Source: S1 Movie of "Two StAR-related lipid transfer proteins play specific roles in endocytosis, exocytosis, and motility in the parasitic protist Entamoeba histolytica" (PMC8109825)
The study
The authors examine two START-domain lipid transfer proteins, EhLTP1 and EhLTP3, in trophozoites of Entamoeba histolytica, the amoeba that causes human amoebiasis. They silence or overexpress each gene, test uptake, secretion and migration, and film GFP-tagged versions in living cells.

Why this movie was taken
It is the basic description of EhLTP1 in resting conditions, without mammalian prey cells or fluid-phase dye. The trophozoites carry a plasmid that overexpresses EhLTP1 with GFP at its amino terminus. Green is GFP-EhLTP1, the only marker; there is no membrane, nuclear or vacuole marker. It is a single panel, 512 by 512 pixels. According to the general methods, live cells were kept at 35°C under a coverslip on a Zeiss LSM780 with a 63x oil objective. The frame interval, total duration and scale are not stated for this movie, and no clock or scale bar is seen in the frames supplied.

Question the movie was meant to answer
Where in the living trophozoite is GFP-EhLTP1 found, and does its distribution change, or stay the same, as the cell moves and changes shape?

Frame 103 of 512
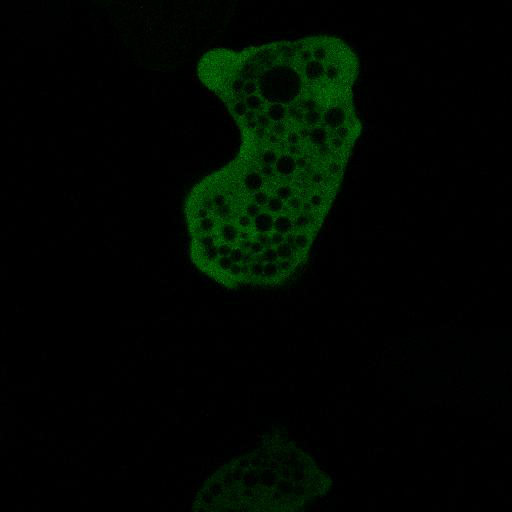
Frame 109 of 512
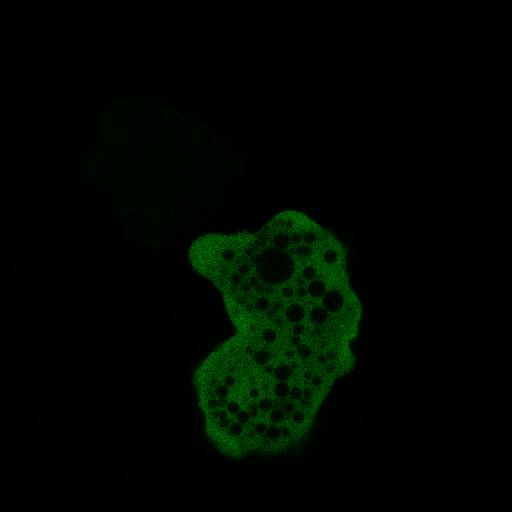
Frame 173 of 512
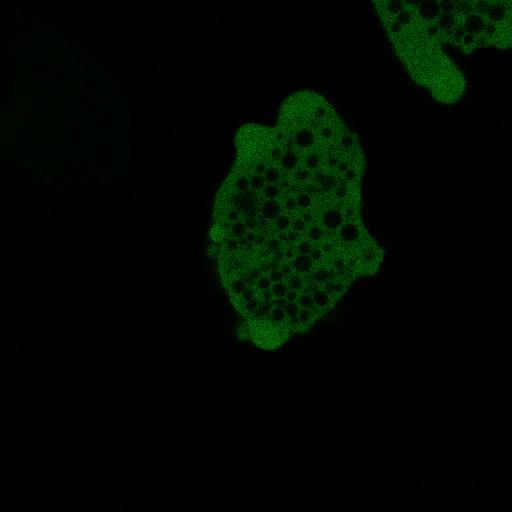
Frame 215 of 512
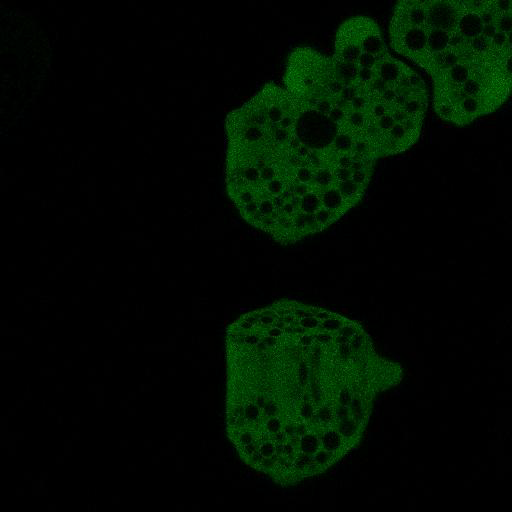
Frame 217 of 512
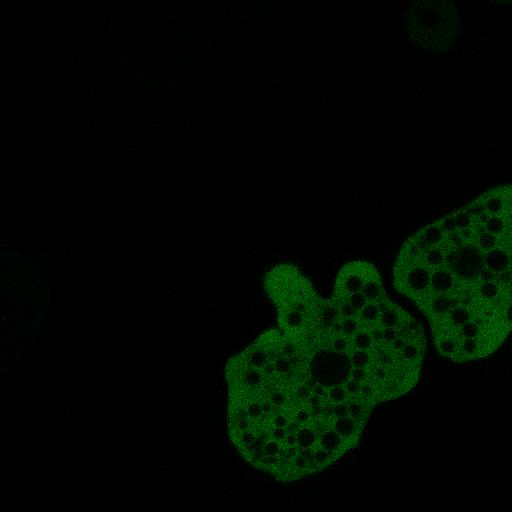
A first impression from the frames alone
Many cells show a single outsized round compartment, which fits an interphase nucleus that largely excludes GFP-EhLTP1. Seen: in the tracked cell one compartment is clearly larger than the other vacuoles (103-117, 161, 215-234, 307-323). The faint neighbour also shows one (379-419), as does the dim cell at 421-423. The second trophozoite (217) and the very bright cell (319) each show one larger, greyer disc. Known: E. histolytica trophozoites usually have one round nucleus, and vacuole sizes would more naturally form a continuum. Inference: finding one per cell across expression levels favours a nucleus over my earlier preference for a vacuole. If so, the protein is kept out of the nucleus, or admitted to different degrees in different cells. Against this, the tracked cell briefly shows two large compartments around 451, and from about 467 several dark compartments have similar sizes.

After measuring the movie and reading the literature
Two kinds of big dark disc, one perhaps nuclear
Amoebae making a green-tagged lipid-transfer protein sometimes show one outsized round hole in the glow, but in one well-measured cell from a companion movie grey and black holes occur side by side, so an outsized hole cannot by itself be called the nucleus.

The tests that would settle this, a DNA or envelope marker and z-stacks, cannot be run on these movies. No hole is identified as a nucleus here.

An Entamoeba trophozoite is packed with vacuoles that exclude cytosolic protein, and usually has one round nucleus. With only GFP, both may appear as holes. The first reader saw an outsized hole in five cells. In three of the five (tracked, faint, dim) it is clearly larger than the rest. In the tracked cell it reaches at least 34 px in 33 of 251 sampled frames, about twice the next largest. It is not in view in 118 sampled frames before 96 or after 371. In the very bright cell the disc stands out by slight greyness more than size.

Greyness looked like the useful clue, with a caution. The tracked body itself falls from about 0.3 to 0.1 of cytosol as its section grows from 25-30 to 42-48 px, so a grey disc can be a sphere cut near its pole. At full size it is as empty as an extrapolated vacuole, 0.12 against 0.105.

The GFP-EhLTP3 movie gives the strongest test, in one cell: a flat grey disc at 0.29 and a black body of similar size at 0.06 in the same frame, with a separate grey branch in the scatter. A neighbour has one grey disc in 22 of 38 sampled frames. Against a simple nucleus reading, the first cell gave two grey detections in 9 of 38 frames. One GFP-EhLTP1 cell in the trogocytosis movie has a disc at 0.14-0.22 in five measured frames, though a disc near that place looks darker in other frames. The one free-GFP cell has no outsized hole.

I infer that grey discs are probably nuclei that partly exclude these fusions, which would be ordinary for a 53 kDa protein. For the tracked cell's dark body the evidence is nearly balanced. Emptiness and the S4 cell favour a vacuole. A recurring 36-40 px maximum, similar size in other cells and no other nucleus candidate favour a nucleus. Its peanut shape at 333-343 shows no septum, but one section cannot exclude fusion.

The paper's text describes cytosol and pseudopods; my searches found nothing on the nucleus, and Fig 8 only draws one. Several figures stayed unopened. The nearest opened paper is the source itself. What remains is a small, unmarked localization detail.

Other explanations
1. All outsized bodies are nuclei with differing admission (first reader): about 35%. For: 36-42 px in 3 of 5 S1 cells plus a 32-39 px grey disc in a fourth; no other nucleus candidate in the tracked cell. Against: S4 has both kinds in 1 cell; tracked body is as empty as vacuoles.
2. No disc is a nucleus; grey ones are vacuoles with contents or autofluorescence: about 20%. For: no marker; two grey detections in 9 of 38 S4 frames. Against: second S4 cell shows a single one in 22 of 23 frames with any.
3. Grey is the optical cap of a dark sphere: seen in the tracked cell f284-308; not excluded for the S1 second and bright cells or S2; does not fit S4 discs that stay grey at 44-51 px.
4. Vacuole fusion at f333-343: not shown, but not excluded, because one optical section cannot give volume.
5. Stage-move shear: rejected; size repeats on still frames.

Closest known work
Nearest opened: PMC8109825 (same movies): reports cytosol and pseudopods; differs in saying nothing found on nucleus or outsized bodies. What is left as new is only an unmarked brightness difference between two kinds of disc.
PMC11560011 (opened, keyword passages): Entamoeba vesicles of about 5 um enriched in HA-EhRacM and macropinosomes of 0.2-5 um, so large vacuoles are ordinary; differs in protein, no passage found on nuclear exclusion.
PMC9122207 (opened, keyword passages): EhPTEN1 in the same organism; no passage found on nuclear exclusion.
PMC5444848 (not opened, abstract only): a nuclear Entamoeba protein.
Established knowledge: typically one round nucleus; fusions near 50 kDa enter nuclei slowly.

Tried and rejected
Blob segmentation joined touching vacuoles; replaced by inscribed circles. Dense S1 segmentation stopped at f157 and f334, and S4 at about f297 of 624, by time limit. Vacuole fusion: inconclusive. A separate grey nucleus in the tracked cell: none convincing. S9 patch 1.11-1.16 times cytosol in 7 of 7 frames, but the finder picks vacuole-free bright spots and is biased upward. Missing checks could not be run: all tool calls are spent.

